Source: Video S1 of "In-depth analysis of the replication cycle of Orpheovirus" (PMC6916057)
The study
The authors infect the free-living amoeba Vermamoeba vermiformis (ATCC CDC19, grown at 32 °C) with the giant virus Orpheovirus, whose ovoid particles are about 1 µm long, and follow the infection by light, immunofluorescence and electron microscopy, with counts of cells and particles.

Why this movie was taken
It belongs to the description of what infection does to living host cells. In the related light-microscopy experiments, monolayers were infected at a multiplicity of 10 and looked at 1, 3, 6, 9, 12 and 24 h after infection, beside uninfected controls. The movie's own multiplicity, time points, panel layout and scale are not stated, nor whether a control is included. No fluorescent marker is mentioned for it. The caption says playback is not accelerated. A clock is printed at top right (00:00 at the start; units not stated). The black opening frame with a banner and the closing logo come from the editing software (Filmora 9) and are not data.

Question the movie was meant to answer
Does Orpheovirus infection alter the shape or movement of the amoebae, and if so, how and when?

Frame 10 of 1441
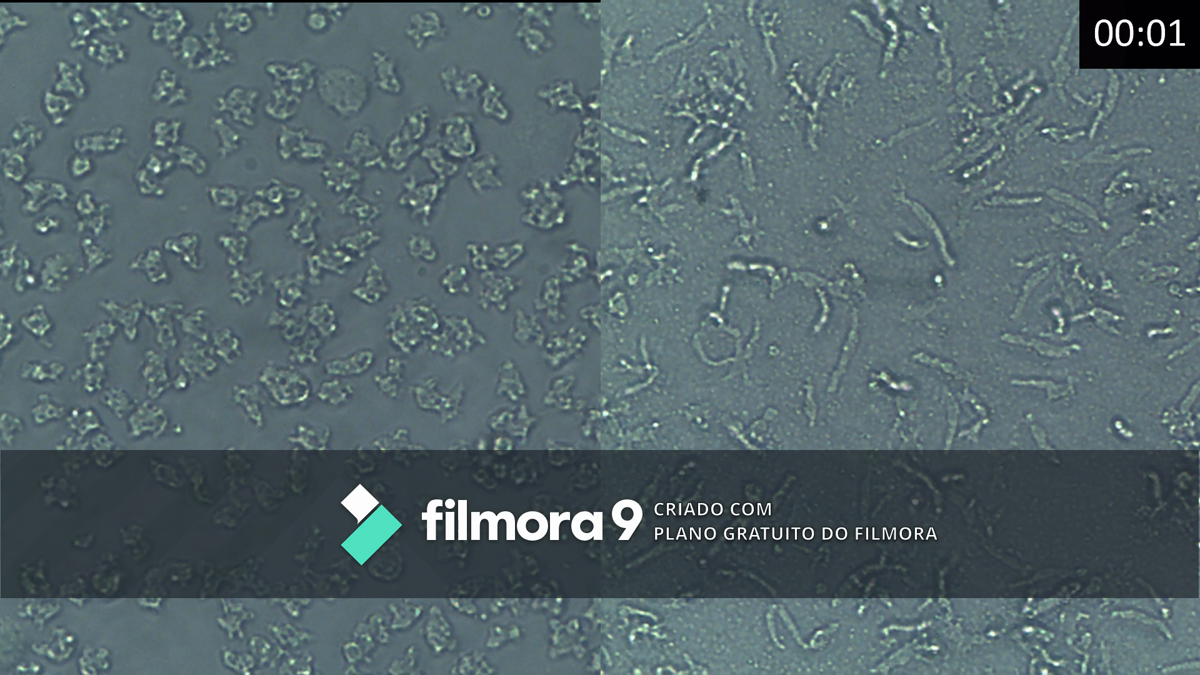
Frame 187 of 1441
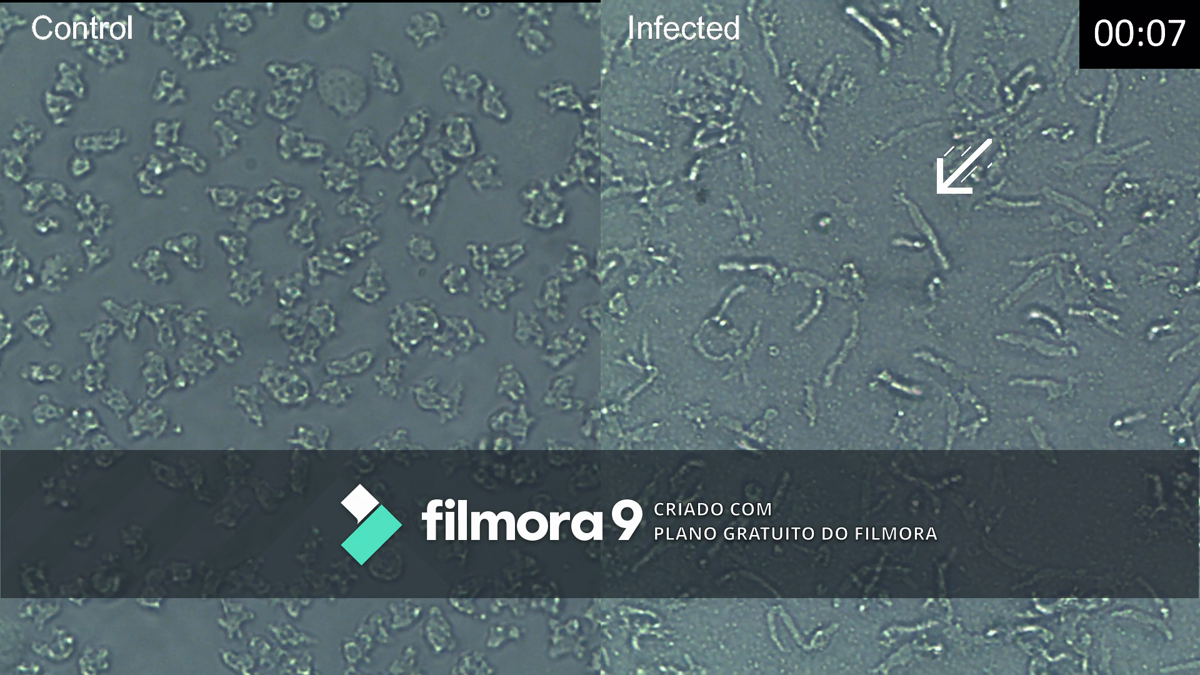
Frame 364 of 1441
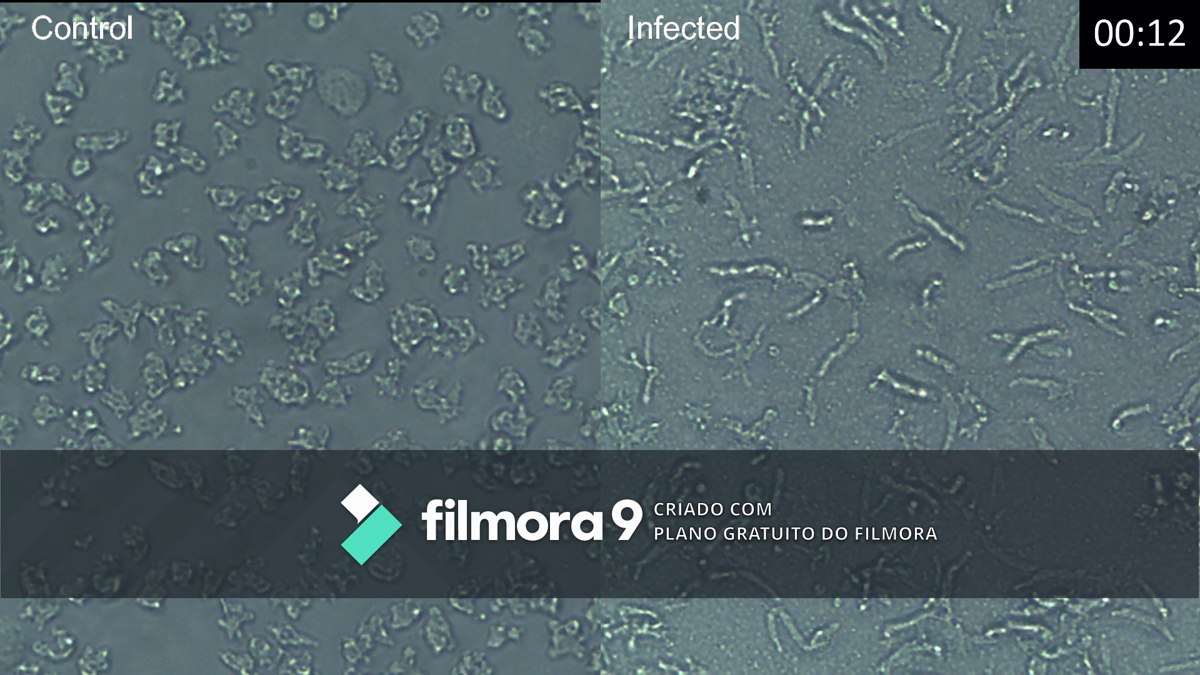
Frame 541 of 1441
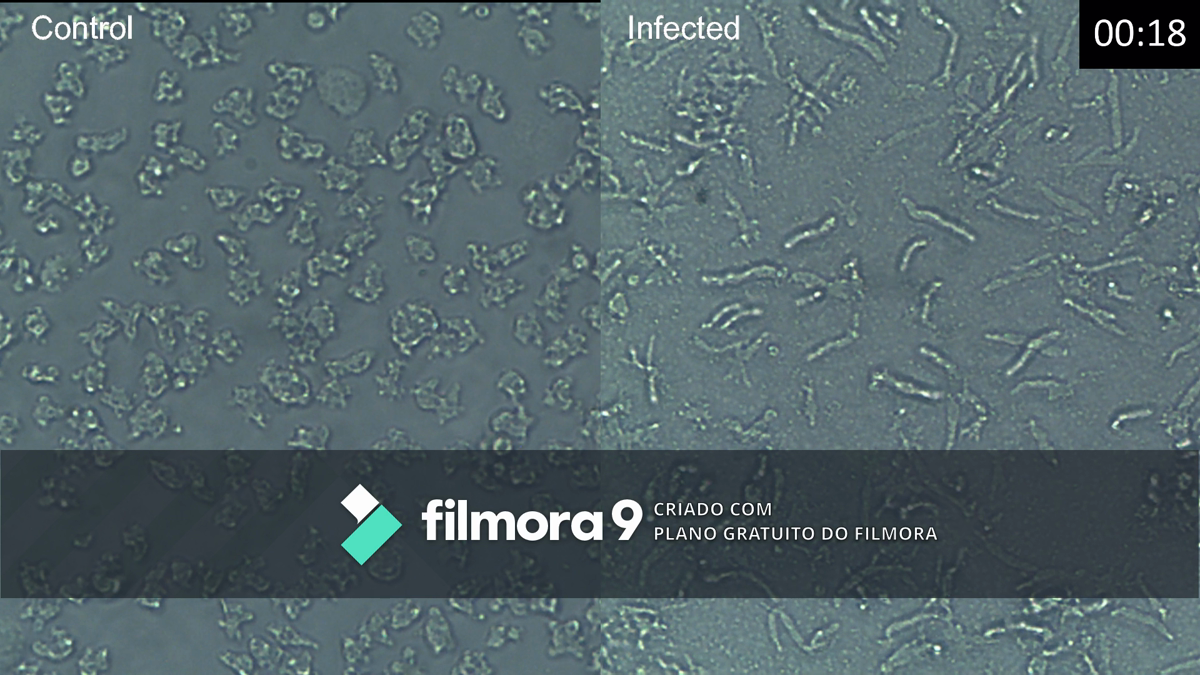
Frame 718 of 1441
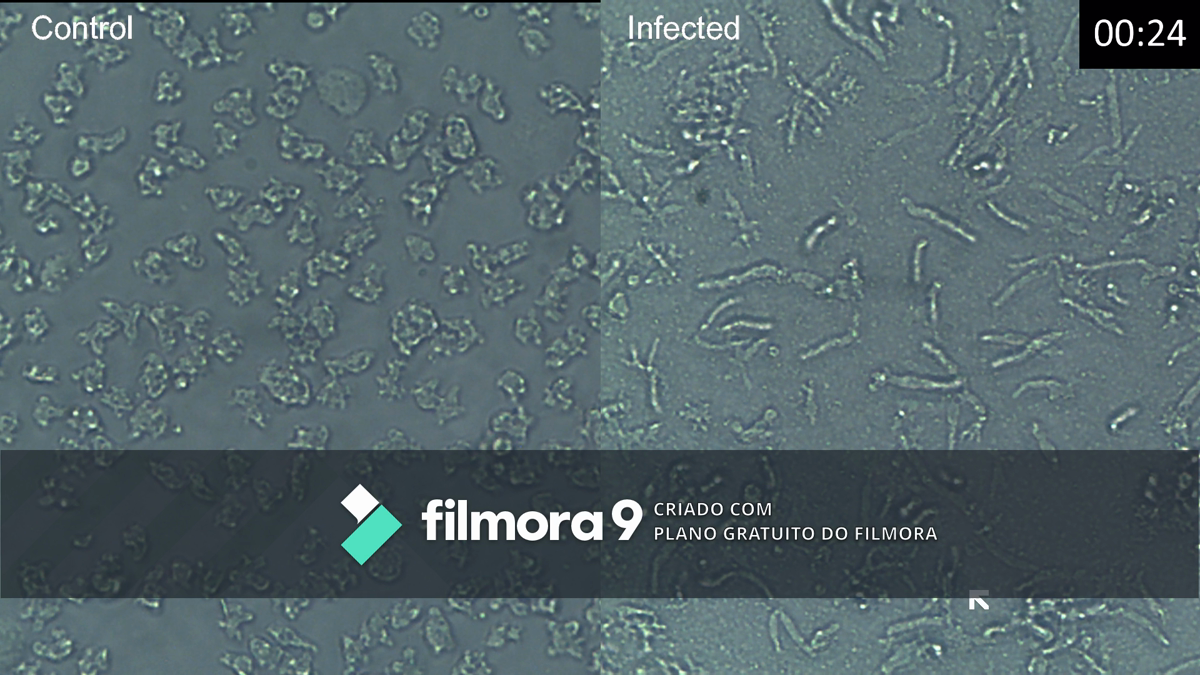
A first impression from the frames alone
One arm swings back and forth about a fixed hub and reverses direction twice. Seen: three arms meet at a bright hub that keeps its place. The long lower arm points down toward the control side at 00:01, passes vertical at about 00:12 to 00:16, leans the other way by 00:20 to 00:25, returns toward the control side by 00:30, and crosses again to the far side by 00:42 to 00:44. The two upper arms change less. The arm also looks shortest near its first vertical pass, so it probably moves partly out of the focal plane. Inference: two reversals on one pivot, while the notes report granule drift in one direction, do not fit steady flow in the focal plane. Candidates are a cortical force that switches sides at the hub, fluctuating flow above the plane, or stage vibration. Three cells may be joined at their tips, or one cell may be branched. The notes describe swings and a reopening hinge but not this repeated reversal on one pivot.

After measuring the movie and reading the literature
A branched infected amoeba waves one arm
In one branched amoeba in a virus-infected culture, a long arm swings back and forth while two sister arms and nearby drifting grains do not follow it; four neighbouring rod-like cells that I picked also change swing direction, and what drives the motion was not tested.

The decisive tests of cause (fixed cells, a still chamber, actin or myosin inhibition, a membrane label) cannot be run on this movie, and one test that could be run gave mixed results. What is shown is movement, not its cause.

The movement is real. One branched body in the infected panel has a long lower arm that swings away from the control panel until about 24 s, returns 13-20 degrees by about 29 s, then swings away again. It reverses twice. Two of two other tracked arms on the same hub do not reverse. The arm looks shortest near 15 s, as if tilting out of focus. The body has at least four arms, and the hub is fixed only to about 4 px, close to the error of the drift controls.

Four of the five other rods I picked also reverse. They were picked because they seemed to pivot, so this is no rate for the culture, and one of the four (E) is poorly measured. The control panel was not tracked.

Passive flow is the main rival. Near the arm, granules do not follow: their velocity correlates negatively with the tip's (r = -0.46), and during the return swing they stay near zero. The tracker recovers artificial drifts of 0.25 px per picture. On the other side, four swinging arms and rods share timing more than chance in the first 29 s (mean |r| 0.75 against 0.46, p = 0.011, a subset chosen afterwards). The signal disappears when the sister arm is added (p = 0.14), or when a fifth rod is added over its valid period (p = 0.47). Flow above the imaged plane therefore remains possible, at about 23%. I give active waving about 65%. A force switching sides at the hub, one of the first reader's candidates, is untested, and the early motion includes a curved neck straightening. Whether this is one branched cell or several joined cells cannot be told.

The source paper reports increased motility, especially of fusiform cells, and shows branched fusiform cells, but the text and figures I read do not describe or plot a swing. The nearest precedent opened is PMC3212573: tail-attached Dictyostelium cells sometimes move actively right and left, called 'waving'. What remains new is one arm of a branched body doing this in an Orpheovirus-infected Vermamoeba culture while sister arms do not reverse: one case of a known kind. It raises, without answering, whether some of the reported motility increase is waving rather than crawling.

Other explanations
Structured or fluctuating flow, especially above the plane (about 23%). For: arm A, D, C, G over 1-29 s have mean |r| 0.75 versus 0.46 in surrogates, p = 0.011 (subset chosen after seeing the data); A, D and G rotate in one sense (r 0.66-0.75) and turn at 23.6, 21.2 and 24.3 s, C at 27.2 s. The earlier six-track p = 0.03 included E's unreliable early part. Against: adding the sister arm gives p = 0.14; with E restricted to after 10 s p = 0.47; over 43 s p = 0.11; signed mean r is 0.10 or less in all four tests. The sister arms do not reverse and in-plane granules do not follow.
Uniform in-plane flow (about 3%): granule r = -0.46; mean velocity correlations -0.02 and -0.12.
Pull by a neighbour or debris (about 7%): a granular cell lies near the tip early; none seen joined to it during the return swing; contact not measured.
Thermal motion (about 1%): inference only.
Vibration or stage drift (about 1%): drift of up to 3 px is not excluded, but it is slow and one-way, against a return swing of about 16 px at the tip.
Separate question, one branched cell or several joined: cannot tell. Fig. 1 shows branched fusiform cells as a class.

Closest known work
PMC3212573 (opened), nearest: Dictyostelium attached only by the tail, the rest free in suspension, sometimes 'move actively to the right and left (waving)'; tail attachment in about 5-10% of wild-type and 83% of talinB-null cells. Same: side-to-side motion about a held base. Differs: uninfected, different amoeba, no multi-armed body described in the passages read. Left as new: reversal of one arm in a branched body in an Orpheovirus-infected Vermamoeba culture, with sister arms not reversing (n = 1).
PMC6916057 (opened): same movie; motility increase and branched cells, not the swing.
PMC8552732 (opened): elongated infected Acanthamoeba related to intercellular bridges, relevant to the joined-cells reading; no swinging in passages read.
PMC6988830, PMC9116030, PMC5786535, PMC6456662 (opened): no arm waving in passages read.
PMC3770602 (title and opening only): swimming amoebae.

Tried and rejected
First arm track locked on the left arm early, and the second used a pivot off the late arm axis; both replaced by the keyframe-guided trace. Patch correlation for granules was replaced by tracking with injected-shift controls. Hub phase correlation was contaminated; spot tracking used.
Base stability: the frame-to-frame test in a check failed, since it reported zero movement for the hub, which creeps 3.6 px. The longer-lag test recovered 5.0 of 5.75 px injected but let the fixed speck walk 3.1 px, so it resolves no better than about 3 px. Largest excursions: A 3.6, D 3.0, C 3.5, G 3.2 px; E 5.5 px with poor matching (0.48). So bases of A, C, D, G stay put to about 3-4 px; E's is not established.
Reversals discarded: D after 29 s (crossing cell, a check turns at 34.6 and 39.2 s). E's 13.2 s turn is weak because it follows an end-on phase. Turns kept: A 2, C 2 (8 and 6 deg), D 2, E 1-2, G 1.

